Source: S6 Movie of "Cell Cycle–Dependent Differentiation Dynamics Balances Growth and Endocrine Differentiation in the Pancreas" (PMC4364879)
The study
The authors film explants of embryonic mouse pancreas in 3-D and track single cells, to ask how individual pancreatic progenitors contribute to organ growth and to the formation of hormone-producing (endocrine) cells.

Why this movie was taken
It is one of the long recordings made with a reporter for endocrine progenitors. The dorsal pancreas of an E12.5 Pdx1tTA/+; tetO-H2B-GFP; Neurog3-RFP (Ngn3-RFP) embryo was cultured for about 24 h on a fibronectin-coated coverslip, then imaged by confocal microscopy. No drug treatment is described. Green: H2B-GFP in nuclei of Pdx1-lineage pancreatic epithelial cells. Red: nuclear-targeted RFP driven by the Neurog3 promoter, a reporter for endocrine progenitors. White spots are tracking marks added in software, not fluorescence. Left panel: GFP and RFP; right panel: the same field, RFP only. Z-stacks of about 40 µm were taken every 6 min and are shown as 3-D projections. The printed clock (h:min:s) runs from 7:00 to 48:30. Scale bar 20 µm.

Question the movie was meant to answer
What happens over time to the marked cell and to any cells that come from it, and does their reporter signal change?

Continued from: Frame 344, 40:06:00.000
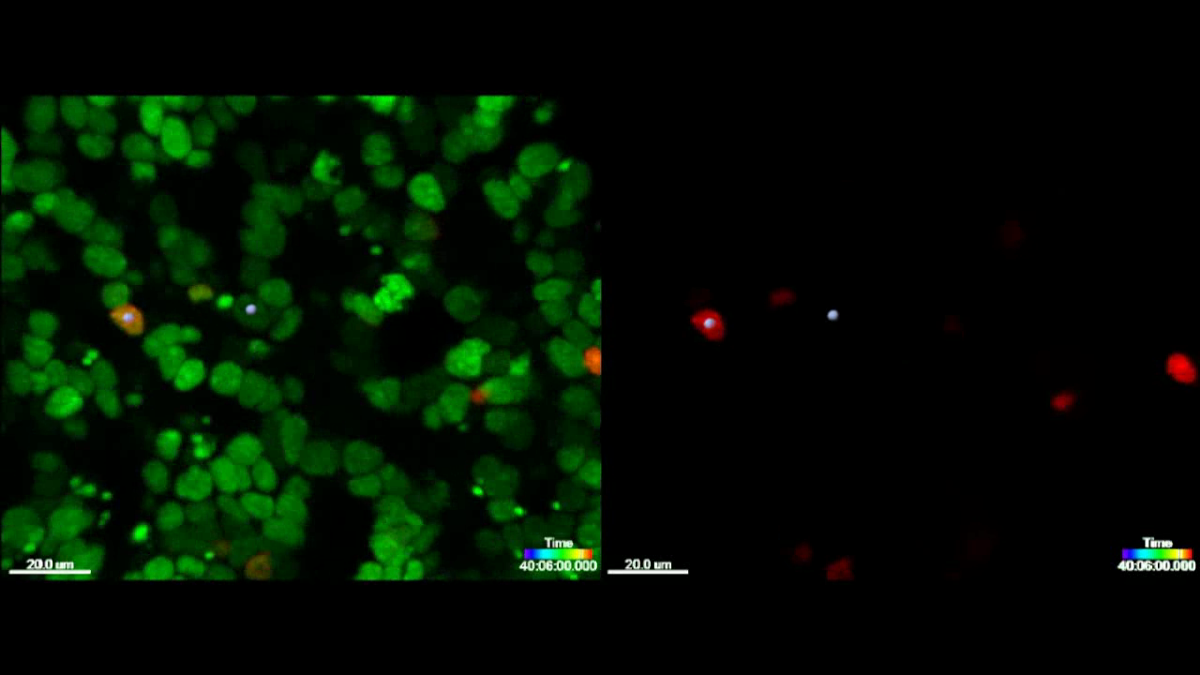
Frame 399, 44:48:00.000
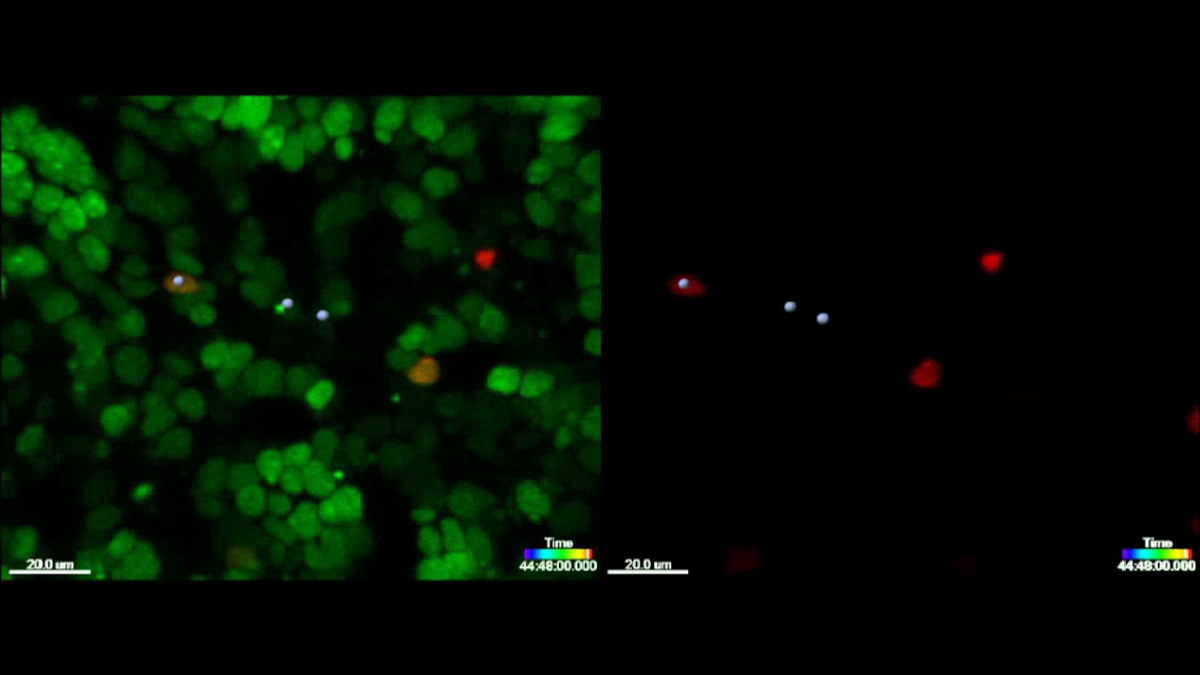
The reporter-negative sister divides between 42:06 and 42:12, about 33 h after her birth, showing that she was still a cycling progenitor. Her nucleus turns large and round at 42:00 and smaller at 42:06, and by 42:12 two tracked nuclei lie 12 µm apart. They are too dim to show condensed chromosomes, so the division rests mainly on the tracking. The daughters move apart to about 16 µm by 42:48, then close to 9 µm by 44:48. Neither shows Neurog3-RFP yet, though under three hours is little time for reporter to build up. A small bright body beside one could be debris.

The committed sister remains undivided and RFP-positive as her nucleus turns and flattens. The original division has therefore given one endocrine-committed cell and one proliferating branch. Her RFP falls by roughly half from 40:06 and her H2B-GFP by nearly as much, so greater depth or a flatter nucleus probably explains most of it; waning Neurog3, as is typical of its transient expression, may add to it.

Outside the clone, a positive cell near the large nucleus-free space goes from barely detectable at 40:54 to bright by 41:18 and persists; a compact, strongly RFP-positive, GFP-poor one goes from faint at 44:42 to bright at 44:48. Both changes are too quick for RFP synthesis, so these cells probably entered the imaged depth.

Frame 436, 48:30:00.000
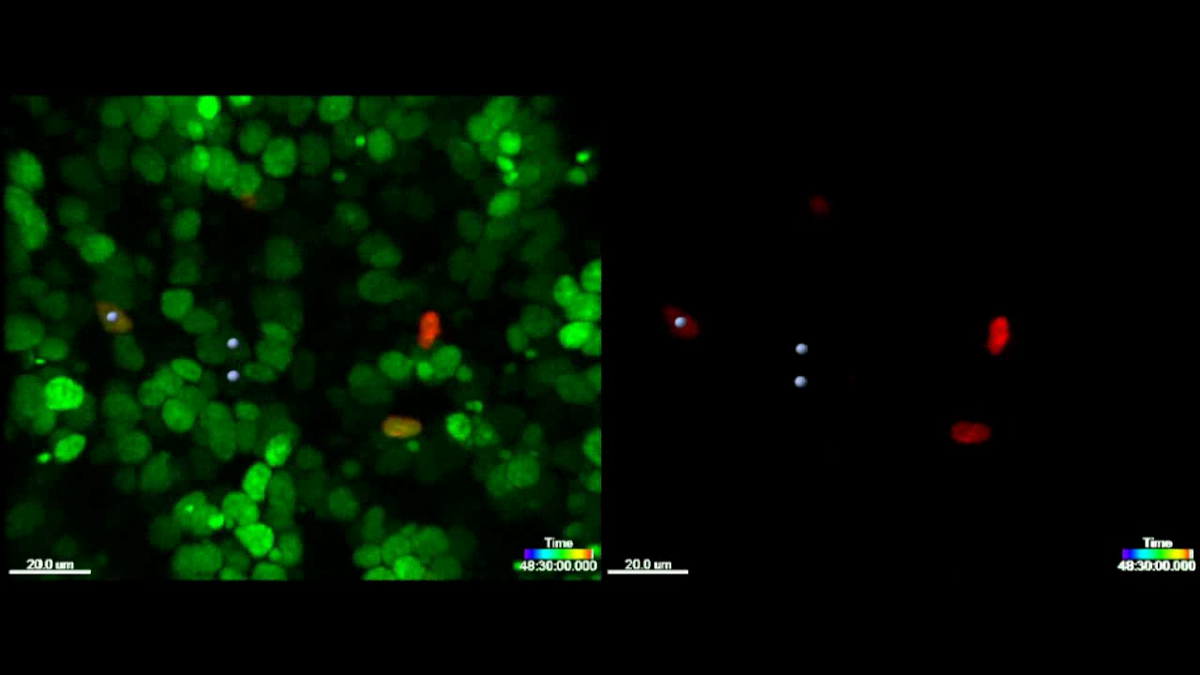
The marked progenitor's clone ends as three cells with an unequal fate outcome: one Neurog3-RFP-positive cell that has not divided in about 39 h, and two reporter-negative daughters of her sister, now over 6 h old. Those daughters stay 5–11 µm apart on very dim nuclei; the weakly positive nucleus beside them from 46:00 to 47:54 is a separate cell. They could still commit, since the positive sister took about 13 h to show RFP.

The committed sister has kept RFP for about 26 h. Her nucleus rounds up by 46:36, then narrows to a spindle by 47:54, and RFP and H2B-GFP brighten and dim together over these changes, so depth or nuclear shape drives the short swings. Beneath them her RFP loses about a fifth relative to H2B-GFP after 44:48 and does not recover. Neurog3 activity may be waning, but the committed cell near the large nucleus-free space shows a similar decline, so photobleaching is also possible.

Outside the clone, the strongly RFP-positive, GFP-poor cell dwindles at 46:00, is barely visible at 46:54 and is bright again by 47:36, and one above peaks then fades by 48:30. Both changes outpace RFP turnover, so these nuclei probably move in depth.

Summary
The embryonic pancreas grows from Pdx1-lineage progenitors that either keep cycling or activate Neurog3, which in other work commits them to endocrine fate, coincides with slower proliferation (PMC4197673) and is restrained by Notch signalling between neighbours (PMC1906762). Here both behaviours run side by side in a remodelling epithelium. The marked progenitor starts reporter-negative at 7:00 and divides at about 9:18–9:30. Both daughters then stay negative for about 13 h, while unmarked cells first show clear Neurog3-RFP from about 13:18. One daughter's RFP rises above background at about 22:18–22:36 and is unmistakable by 25:24; she remains positive and undivided to 48:30. Her RFP grows until about 33 h on the clock and is much dimmer at the end, through depth, bleaching or waning Neurog3. Her sister stays negative and divides at 42:06–42:12, giving two cells still negative at the end. The sisters usually lie 20–33 µm apart, without steady dispersal. Committed cells stay scattered among negative progenitors, several of which complete mitosis, one right beside the positive sister. Bright globules are most numerous at about 36–42 h, suggesting cell death. Abrupt changes across many nuclei probably reflect shifts in imaged depth, so the number of positive cells is unreliable.

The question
The marked cell divides once, and its daughters diverge: one switches on the Neurog3 reporter and is not seen to divide again, whereas the other stays negative and divides. The clone ends as one positive and two negative cells. The movie answers this clearly up to 48:30: 7:00 shows one negative cell, 17:12 two negative sisters, 27:06 and 34:06 one positive sister, and 48:30 all three. The second division is the weakest step, because it rests on tracking of dim nuclei. A simple lag between sisters is unlikely: in the study's companion film of a symmetric pair (S7 Movie, by its legend) both daughters turn positive within 2.5 h of each other, whereas this sister stays negative for almost 20 h after the first turns on. Later activation in the negative pair remains possible. One clone cannot show whether fate was unequal at division or chosen later, nor how common this outcome is.

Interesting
1. The reporter-negative sister takes about 33 h to divide. This could mean progenitors slow or pause their cycle, or that culture or imaging slows them. I am moderately sure of the interval, unsure of the cause. A FUCCI cell-cycle reporter, with lower light doses and EdU labelling in unimaged embryos, would test this.

2. An unmarked committed cell travels about 18 µm between 27:42 and 28:36, with a bilobed, narrowed nucleus, while its neighbours shift much less. It may be leaving the epithelium to migrate; Neurog3 is known to trigger such delamination (PMC4197673). I am fairly sure it moves, but delamination is a guess. Membrane and E-cadherin or laminin labelling, with myosin or Rac inhibition, would test it.

3. Some strongly RFP-positive nuclei are GFP-poor: one near the upper edge at 30:42–34:18 has less than half the GFP of a typical nucleus while its RFP is near the display limit, and another looks alike at 48:30. They might have reduced Pdx1-driven expression or diluted H2B-GFP before commitment. I am fairly sure of the low GFP as displayed, unsure of the cause. Per-nucleus measurement of both channels through the full stack, plus PDX1 and NEUROG3 staining, would test it.

